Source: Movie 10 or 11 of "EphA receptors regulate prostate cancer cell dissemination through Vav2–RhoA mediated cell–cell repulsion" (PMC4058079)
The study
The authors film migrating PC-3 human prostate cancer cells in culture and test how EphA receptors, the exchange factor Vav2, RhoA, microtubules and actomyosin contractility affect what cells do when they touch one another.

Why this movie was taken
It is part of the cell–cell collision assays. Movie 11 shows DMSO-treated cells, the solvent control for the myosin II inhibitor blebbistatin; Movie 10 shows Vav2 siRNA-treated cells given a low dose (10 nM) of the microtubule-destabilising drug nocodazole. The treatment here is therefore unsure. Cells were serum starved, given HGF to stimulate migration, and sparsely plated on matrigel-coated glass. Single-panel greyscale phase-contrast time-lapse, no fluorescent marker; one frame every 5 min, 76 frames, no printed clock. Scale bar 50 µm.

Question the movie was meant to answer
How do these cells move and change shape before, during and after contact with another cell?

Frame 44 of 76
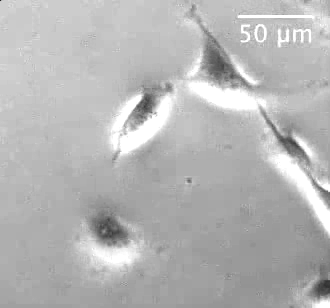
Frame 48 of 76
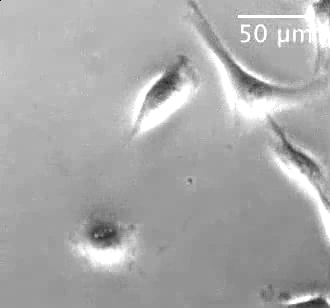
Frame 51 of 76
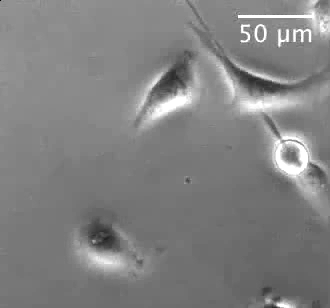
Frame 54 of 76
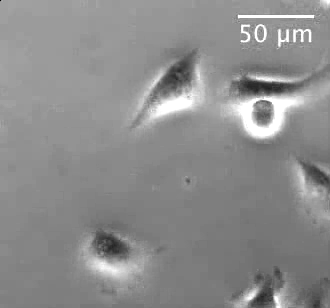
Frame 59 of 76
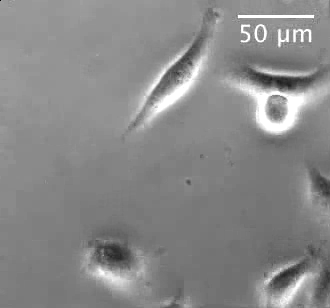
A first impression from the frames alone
A stretched cell appears to become a sphere and is reeled about 35 µm to a neighbour along its own tether. Seen: at frame 50 a long bright flank still runs beside the small cell. At frame 51 that flank is gone and a sphere about 20 µm wide sits on a short dark process leading to the top cell. At frame 52 the sphere lies against the top cell and the process is gone. The same interval brings loss of the longer strand beyond the top cell and leaves a small stub. A jump of about 35 µm in 5 min is at least 7 µm/min, several times the roughly 1 µm/min at which cells crawl elsewhere in this movie. Established: stretched cells can recoil when adhesions fail under actomyosin tension. Inference: the neighbour end of the process was anchored more firmly than the cell's own matrix adhesions, so release of the rear pulled the whole cell toward the contact, the reverse of contact repulsion. The small cell lying along the process stays in place, so it was not holding the cell mechanically. The sphere's identity rests on simultaneous disappearance and appearance across a 5 min gap.

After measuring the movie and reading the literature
Rounding cell jumps 34 µm to its neighbour
In one event in one movie, a ball that is probably a stretched prostate cancer cell rounding up moved 34 µm along a thin arm to a neighbouring cell within five minutes and then stayed round there for about two hours; the cause is untested and is probably ordinary rounding for division or loss of grip.

What could not be tested comes first: there is no wider field, chromosome marker, adhesion marker or faster imaging, so the identity of the ball, its cell-cycle state and its anchor are inferred. This is 1 event in 1 of 6 movies.

The event itself is real. At frame 50 a long cell, mostly outside the crop, lies at lower right with a thin process running to another cell. At frame 51 its bright flank has gone and a sphere hangs on the process; at frame 52 the sphere sits against the other cell, 34 µm away. That is at least 6.8 µm/min, against roughly 0.8 µm/min for crawling PC-3. Drift is too small to matter, and the small cell stays.

The process had earlier crossed the top cell and ended beyond it. Between frames 51 and 52 a strand beyond also disappears, leaving a stub. If it is the same process, both sides collapse toward the crossing, and the hold there outlasted the others. Some evidence cuts against this tidy picture: the strand was already fading before frame 51, dark signal lingers in the flank box until 53, and the neighbour withdraws its own arm at 52-53, so it may not be a passive anchor.

The first reader described elastic recoil. That could drive the jump but does not predict what follows. The ball stays round for 125 min without visible division or respreading, partly cropped late on. In the DMSO movie 1 round cell elongates again in about 20 min. Fig. 6A shows this field as Vav2 siRNA with nocodazole, so it is Movie 10. Delayed mitosis is plausible: 20-100 nM arrests other lines, though 10 nM in PC-3 was not tested. Against mitosis, the collapse is fast and the distal strand does not stay anchored. I put mitotic entry at 0.45, interphase de-adhesion at 0.35, and a dying, detached or unrelated cell at most of the rest.

None of 5 other movies, mostly sampled, shows it. The paper uses this movie for the left-hand collision only. The nearest opened work describes rounding with slipping or fixed fibres; others add fibre severing and stronger neighbour adhesion in mitosis. What is left as new is a single example of a rounding cell carried to its neighbour. Calling it the reverse of contact repulsion is not supported, because nothing shows that contact signalling triggered it.

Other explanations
1. Interphase rear release and elastic recoil (first reader), about 0.35, included above. For: speed, loss of distal strand (slipping tips in de-adhesion), fast shortening in 2 of 5 other movies. Against: no respreading for 125 min.
2. Dying or detached cell caught by the neighbour or carried by fluid, about 0.12. For: long round state, no marker. Against: sits on the process line, ends where the process met the neighbour, no blebbing, moves with the neighbour.
3. Unrelated floating cell, about 0.06. For: 5 min gap, elongated body mostly out of crop, flank dark-depth persists to frame 52. Against: process reaches the sphere's pole at 51.
4. Splice, drift or contrast artefact, below 0.02.
5. Small cell became the sphere: unlikely, still there at 52.
Neighbour reeling it in or retracting its own arm: not separable from the sphere's contraction; the neighbour does change shape at 52-53.

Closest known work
Nearest opened: PMC10165398, HeLa rounding in mitosis or on Accutase; same rounding with retraction fibres, tips stay in mitosis and slip in de-adhesion; no transport to a neighbour in the passages read. PMC10104879 (opened): mitotic cells weaken matrix adhesion and strengthen adhesion to neighbours, by force spectroscopy. PMC7614879 (opened): contractility severs retraction fibres in Ras cells. PMC8657032 (opened): low-dose nocodazole mitotic arrest at 20 and 100 nM in U2OS, 100 nM in HeLa. PMC9106588, PMC6863396: abstracts only. Left as new: one example of a rounding cell carried to the neighbour that its process crosses.

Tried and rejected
Drift or splice: rejected. Threshold-hole sphere tracking failed at frame 51 and in many late frames, replaced by template and ring measurement. Kymograph was clipped at the image edge and not used. Neighbour segmentation after frame 60 fails or jumps (nothing found at 62-65), so comovement is claimed only for 55-60. Flank dark-depth did not show the loss at 51 that the bright fraction showed. DMSO/Movie 11 identity rejected. Searches found no direct match.

